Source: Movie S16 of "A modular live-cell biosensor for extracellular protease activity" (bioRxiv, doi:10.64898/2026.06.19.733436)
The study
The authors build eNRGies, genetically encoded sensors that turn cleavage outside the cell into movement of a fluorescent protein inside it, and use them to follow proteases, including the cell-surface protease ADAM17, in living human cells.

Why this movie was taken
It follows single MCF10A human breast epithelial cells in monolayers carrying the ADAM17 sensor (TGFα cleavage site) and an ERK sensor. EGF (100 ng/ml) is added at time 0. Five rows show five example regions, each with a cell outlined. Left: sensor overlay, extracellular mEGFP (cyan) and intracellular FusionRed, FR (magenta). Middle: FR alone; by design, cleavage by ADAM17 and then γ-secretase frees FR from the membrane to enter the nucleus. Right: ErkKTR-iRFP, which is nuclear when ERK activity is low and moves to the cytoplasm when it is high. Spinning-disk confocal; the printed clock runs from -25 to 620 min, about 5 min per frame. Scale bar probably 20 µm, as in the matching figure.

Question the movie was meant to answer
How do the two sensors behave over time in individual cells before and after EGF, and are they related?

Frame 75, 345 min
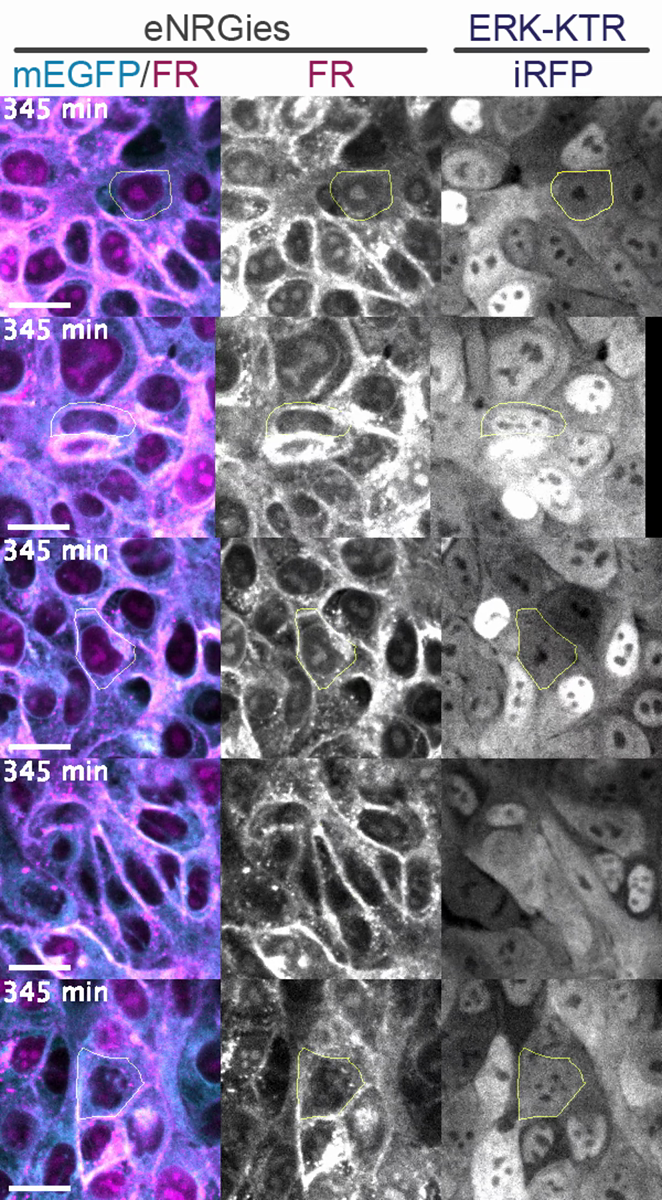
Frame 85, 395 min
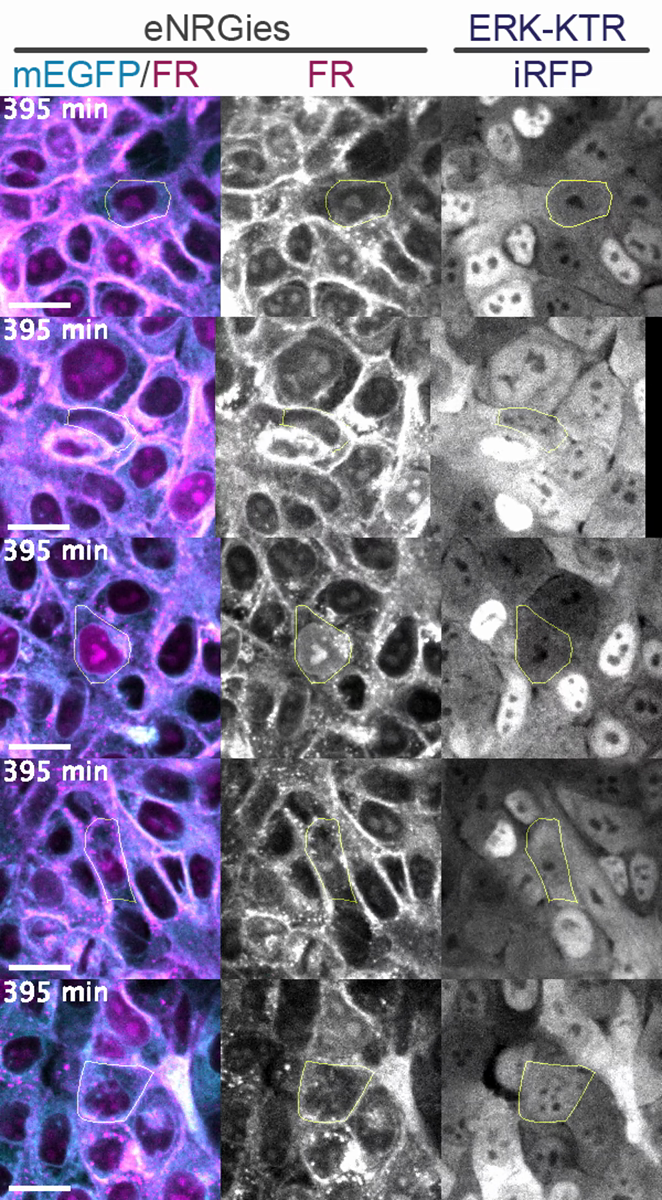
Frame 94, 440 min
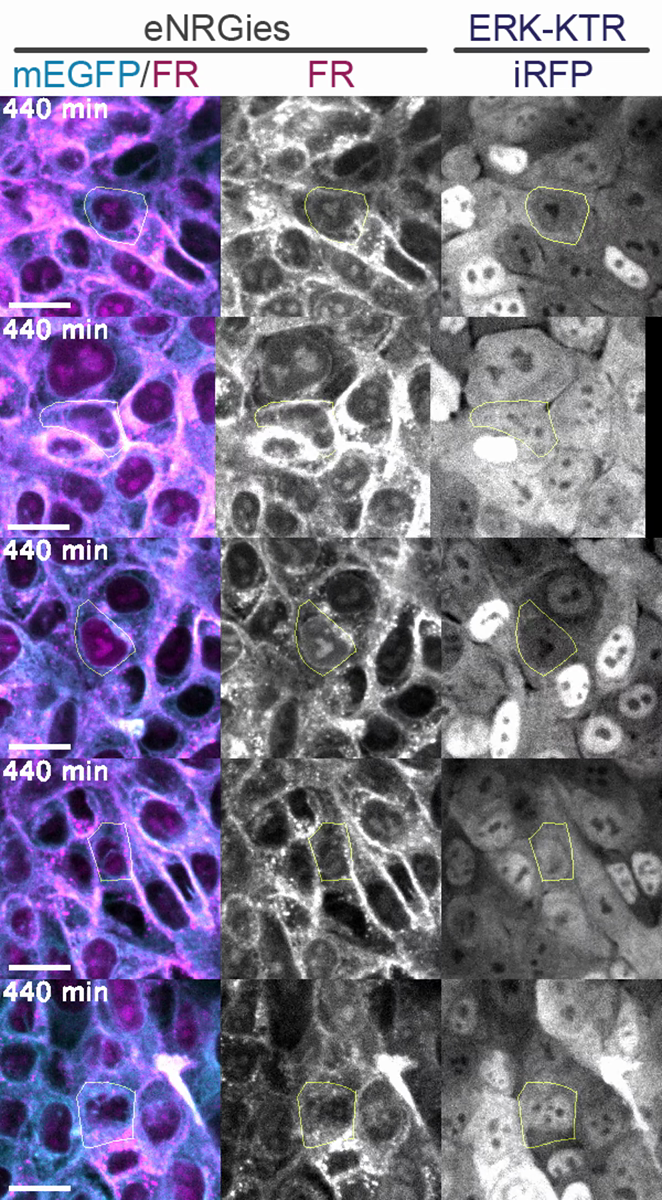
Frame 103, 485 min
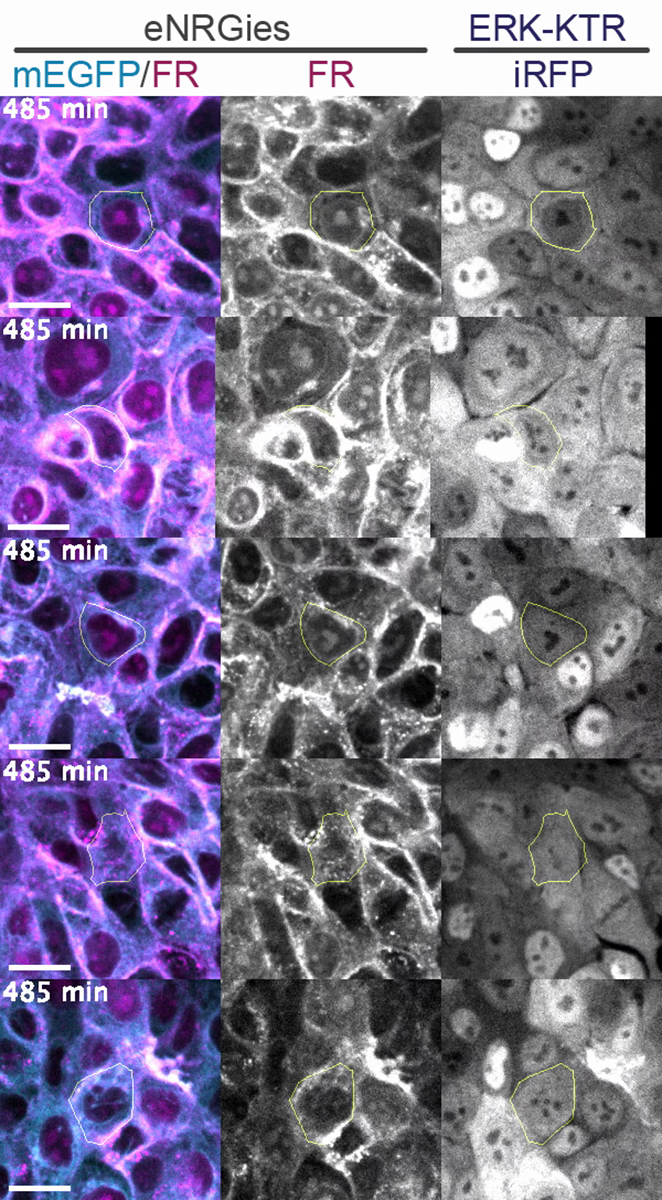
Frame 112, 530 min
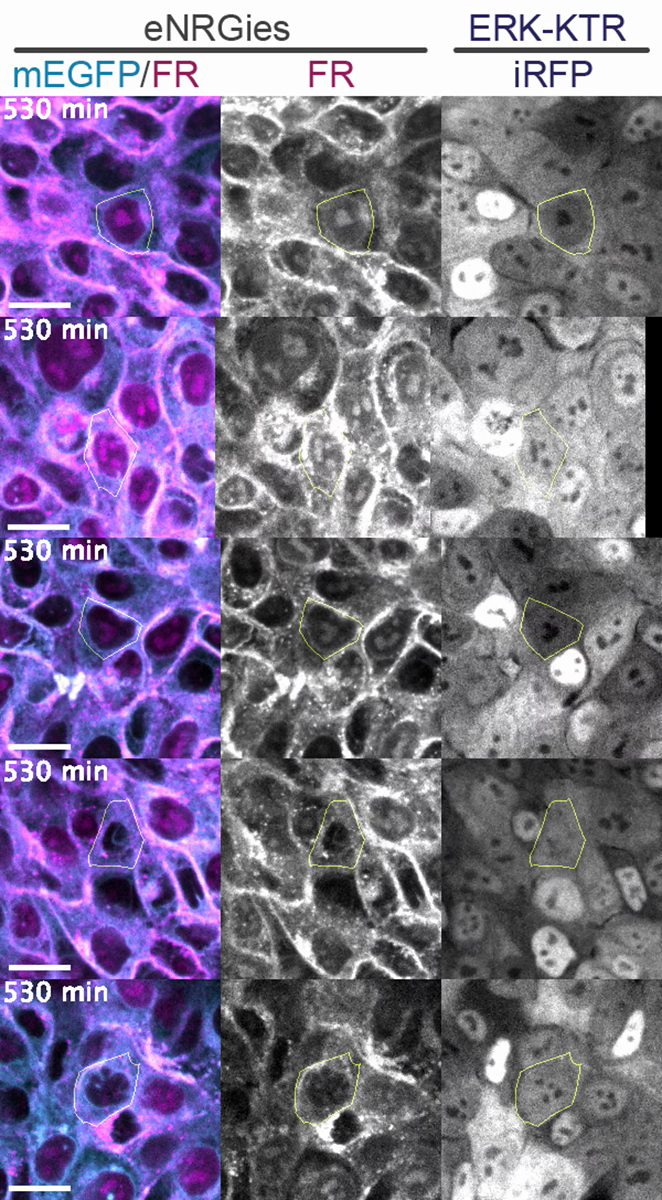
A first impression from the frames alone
Freed FR falls from its peak while ERK reporter still reads active. Seen: during the third, sustained activation, nuclear and nucleolar FR peak at about 375-410 min, then fall by more than half by about 480 min and dim again by 530 min. KTR stays lower in the nucleus than in the cytoplasm for most of that time, moving closer to even only briefly near 485 min. Inference: loss overtakes supply without ERK shutting off. Cleavable surface sensor may run out, ADAM17 or its partner iRhom2 may adapt, or γ-secretase may become limiting. If general, nuclear FR would behave as an adapting readout rather than a simple integrator of ERK activity, which matters for using the sensor over hours.

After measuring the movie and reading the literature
Protease signal fades while ERK stays on
In one human breast cell, freed sensor protein in the nucleus peaks about 400 minutes after EGF and is back to its starting level by about 530 minutes although the ERK reporter still reads active; a complete fall of this kind was seen in only this one cell, and its cause is untested.

The tests that would name a cause, blocking cleavage at the FR peak, labelling the surface sensor and taking z-stacks, cannot be run on these movies. What follows is what is seen, then what is inferred.

ADAM17 cuts the sensor outside the cell, gamma-secretase frees FR, and FR enters the nucleus. If cutting followed the level of ERK, nuclear FR should stay up while ERK stays up. In the row 3 cell it does not. Nuclear FR rises to 117 grey levels at 395 min and falls to 61 at 475 and 42 at 535 min, its starting level. The ERK reporter stays above 0.85 cytoplasm/nucleus in every measured frame from 335 to 560 min, against 0.50 when ERK is low. Nuclear area and panel brightness are steady. The observation is confirmed.

It is also the authors' own example: Fig. 7f,g show this cell and plot the same divergence. The text I read speaks of pulses and does not comment on it. Detrending flattens the ERK plateau in the processed trace.

The earlier fall came with ERK low. The late one is as fast or faster: half-time 59-61 min against 62-106 min, depending on the measure. Unless clearance sped up, supply had dropped to about its ERK-low level.

In this cell mEGFP edge contrast falls from 38 to 8 as FR peaks and returns to 36 by 535-570 min (montage). I infer draw-down, then weaker cutting. Against that, row 5's edge stays level through its second FR peak, row 4's does not fall during its first FR rise, and row 1 is unreadable. A focus change could mimic part of it.

How general is it? Of 24 nuclear-FR falls in automatic tracks, nine kept the ERK ratio above 0.85, seven cleanly. Six of the seven fell by only 22-37%, and ERK also eased in most; a full return to baseline under high ERK was seen in 1 cell. In Movie S15, one EGF field, nuclear FR goes 37, 58, 40, 38, 40 with the ERK ratio at 0.82-0.93 after an early 1.19 (baseline 0.55), so part of that decline follows ERK's own decline; untracked high-ERK cells go from 65 to 44. Fig. S10c agrees. Row 1 goes the other way: late FR rises for about 200 min under sustained ERK.

Known routes exist, PMA-driven loss of ADAM17 and iRhom2 phosphorylation, but neither shows this under EGF.

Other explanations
1. Depletion alone. For: edge mEGFP minimum coincides with the FR peak; field mEGFP falls 192 -> 152 at the FR peak and recovers only to 154-166. Against: in this cell the edge refills while KTR is highest. 0.3.
2. FR follows ERK onset or pulses rather than ERK level. Fits the flickering C/N and the authors' pulse wording; hard to separate from adaptation. 0.3; overlaps the main explanation.
3. KTR is a poor late readout of ERK (saturation, another kinase). MEKi and gefitinib keep field C/N low to about 450 min (Fig. S10c), which does not settle one cell. 0.15.
4. Faster FR clearance or export under ERK. The median fits allow it; mean and 97th-percentile fits overlap. 0.1.
5. Focus, shape, bleaching or display scaling. 0.1 for the FR fall (area and panel FR steady; authors' raw ratio agrees); 0.35 for the edge recovery.
6. gamma-Secretase limiting. FR/mEGFP at the edge does not rise in the fall (1.25 -> 1.16-1.22 -> 1.06), but the test is not specific: field FR/mEGFP rises with DAPT (0.48 -> 1.46) and also with MEKi (0.71 -> 1.47) and gefitinib (0.60 -> 1.32). Not excluded; 0.1.

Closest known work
Nearest: the source preprint, opened. Same cell, same traces. What is left as new is only the reading: weakened coupling, and the edge-contrast course in this one cell.
PMC5059621, opened at passages: PMA raises surface ADAM17, then causes internalisation and degradation over hours and abolishes shedding; GPCR ligands do not change surface ADAM17. Same: shedding capacity lost after strong stimulation. Differs: PMA, bulk assays in HEK293/HeLa, no single-cell ERK; its physiological stimuli argue against that route here.
PMC5656746, opened at passages: iRhom2 phosphorylation downstream of MAP kinases drives rapid stimulated shedding (5-20 min). Same: the kinase-to-ADAM17 link. Differs: no decay under sustained ERK in the passages read.
PMC4670727, search result only, not opened: transient versus sustained ERK in single cells; no protease readout.
Searches 29-34 and 39 returned no paper, by title and opening, on single-cell ADAM17 adaptation under sustained ERK.

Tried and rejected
Rejected: a display or bleaching cause for the FR fall (panel FR flat). Rejected as decisive: FR/mEGFP as a gamma-secretase test, because it also climbs with MEKi and gefitinib. Row 2's outlined cell could not be measured (13 of 130 frames). Two of nine 'ERK-on' falls discounted: r3 t18 at the end of the movie, and r4 t24, whose nuclear area halves. Band-averaged edge mEGFP was replaced by edge contrast because at the peak it equals background. Edge contrast did not repeat in rows 4 and 5 and was unreadable in row 1. A search for KTR off-target kinases returned nothing relevant.

